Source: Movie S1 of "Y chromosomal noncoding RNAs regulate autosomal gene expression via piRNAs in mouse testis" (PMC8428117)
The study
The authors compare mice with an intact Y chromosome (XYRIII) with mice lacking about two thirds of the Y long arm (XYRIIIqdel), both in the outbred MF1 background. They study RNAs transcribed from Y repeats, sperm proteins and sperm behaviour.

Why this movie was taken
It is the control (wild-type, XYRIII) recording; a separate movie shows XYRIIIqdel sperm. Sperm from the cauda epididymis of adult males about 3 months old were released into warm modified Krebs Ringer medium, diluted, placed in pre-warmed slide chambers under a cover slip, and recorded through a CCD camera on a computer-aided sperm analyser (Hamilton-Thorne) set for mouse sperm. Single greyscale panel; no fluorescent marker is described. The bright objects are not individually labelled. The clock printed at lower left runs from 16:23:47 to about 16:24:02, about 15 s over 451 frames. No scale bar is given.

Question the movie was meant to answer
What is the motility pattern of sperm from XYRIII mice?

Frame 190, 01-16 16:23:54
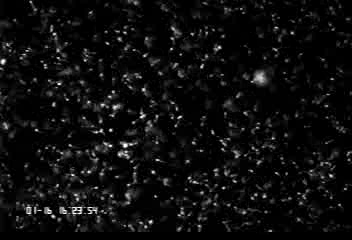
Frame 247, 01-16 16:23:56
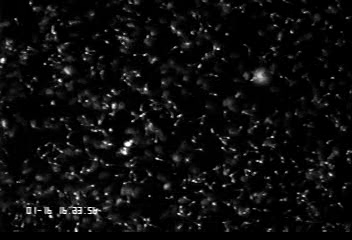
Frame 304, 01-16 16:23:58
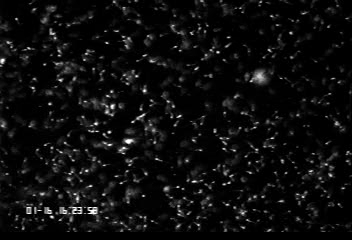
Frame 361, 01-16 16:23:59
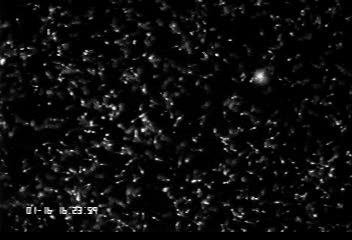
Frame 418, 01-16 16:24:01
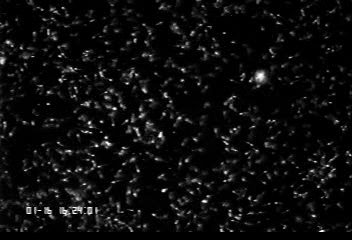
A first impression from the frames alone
A bright body held in a cluster for about 4 s breaks free and travels along a slow, one-way curving path. Seen: from frame 190 to about 304 the upper body of the cluster tilts and flattens but stays within about a head length. Between about 309 and 322 it blurs and lifts. A rounder body then climbs up and right, levels off, and ends heading right and slightly downward. An upright rod is left behind, and nearby heads and the large blurred body do not move. The notes put its pace at about a third of the free swimmers'. The sampled turns run mainly in one sense, which random nudging would not favour. Inference: this looks like release of a tethered, weakly propelled sperm or small clump with an asymmetric beat. It would mean that some 'non-progressive' cells are active sperm held by adhesion. The identity link through the split and the refocusing around frames 322-348 is the weak point.

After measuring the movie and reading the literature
A bright sperm body slowly leaves a clump
In one crowded recording of normal mouse sperm, a bright body that had stayed in a clump for about three seconds drifted slowly away along an arched path, but the recording cannot settle whether it is one cell throughout or whether it swims by itself, and mouse sperm coming loose after a short attachment are already published.

The movie shows a dense suspension of epididymal sperm from control mice. After a stage move, a bright clump sits left of centre. The first reader proposed that its upper body is held for about four seconds, then breaks free and travels a slow, one-way curve.

Two things remain unsettled. The tail is not resolved, so attachment and self-propulsion cannot be tested. And two measurements disagree about identity. Listing the brightest points without any model gives one continuous peak at all 23 sampled frames through the split (306-350), with weaker rod peaks appearing only from 336. Fitting overlapping spots instead sends the original bright component into the rod and traces the moving head to a neighbouring blur, in both time directions; repeated starts collapse to a single solution and the spots overlap closely. I lean slightly towards one object but cannot decide.

The displacement itself is real. The field is stable to about a pixel. The body moves only a few pixels from frame 190 to 280, creeps from about 280, earlier than stated, and covers about 37 pixels by frame 451. A kymograph shows a slow unbroken trace. Its 0.28 pixels per frame is about a quarter of the median of 51 directed swimmers. The path bends clockwise until about frame 410, then slightly back, so "one-way" is only partly right.

Several measurements go against an active swimmer. There is no dominant wobble. The body's long axis does not follow its heading. The rod creeps the same way, and slow neighbours lean clockwise, 14 of 28 against 2. But 3-6% of other centres score as high, so a swirl is not established either. Speed barely tracks neighbouring activity, which speaks against collisions.

In the deletion-strain movie one sperm emerges from the edge of a rosette and moves off. Its earlier attachment is not shown, and one cell says nothing about genotype.

The source paper describes progressive against stalled motion and no clump release in the passages read; the three figures viewed do not show motility. The general phenomenon is published: Babcock and colleagues filmed a mouse sperm held about four seconds that then swam free, and showed that non-rolling sperm follow curved paths.

This is therefore best read as one poorly resolved case of a known kind of behaviour. That non-progressive cells are active cells held by adhesion is not shown here. High-speed imaging of a more dilute sample would test it.

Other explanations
(1) Two cells: the original bright body becomes the rod and a second, overlapping sperm becomes the moving head (about 30%). For: fits in both directions, image softening from about frame 330. Against: no second peak and no hand-over dip at 327-336 in the raw maxima; the brightest spot had already moved about 6 px.
(2) Passive carriage by beating neighbours or a slow local swirl (about 20%). For: the rod creeps the same way; 14 of 28 nearby slow objects go clockwise against 2 anticlockwise, 12 near zero. Against: 3-6% of other centres score as high, the effect is weaker after frame 310 (12-18% of centres as high), and the count includes the body itself.
(3) Step-by-step collisions (under 5%): speed correlates weakly with local activity (r = 0.21), and r is -0.34 to -0.66 for activity 5-20 frames before. This also argues against simple carriage.
(4) Stage drift or splice: excluded for 190-451.
(5) A fast cell passing through: excluded by the slow continuous trace.

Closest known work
PMC4354980 (Babcock 2014, opened), nearest: mouse sperm loosely tethered to surfaces or other cells; Fig. 5A tracks one cell held about 4 s that detaches spontaneously and swims free; non-rolling sperm circle clockwise or anticlockwise. Same: species, short hold, departure, curved paths. Different: resolves head side and beat; its released cell swims freely. Left as new here: only a slow departure through a dense clump, in one event of unsettled identity.
PMC9502204 (opened): clockwise path chirality of mouse sperm; release not tested.
PMC11584178 (opened): clustered mouse sperm rearranging in the uterus; sections read do not measure a single release.
PMC7463926 (opening only): bovine head-to-head agglutination. PMC9019019 (opening only): hyperactivation releases pig sperm from oviduct glycans.

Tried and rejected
Backward tracking from a hand-read end position locked on a stationary head. Nearest-peak tracking of neighbours jumped onto the body. The local swirl test was suggestive only. The spot fit alone was rejected as proof of two objects: the 20 starts collapse to one solution and the raw maxima disagree. A long slow Movie S2 track, (253,98) to (263,60), looked like a linking error and was not used. The first linker found no fast swimmers in the main movie, so a median-subtracted linker was used; its tracks were not checked by eye and its longest (0.53 px/frame) may be false, so the median is quoted.

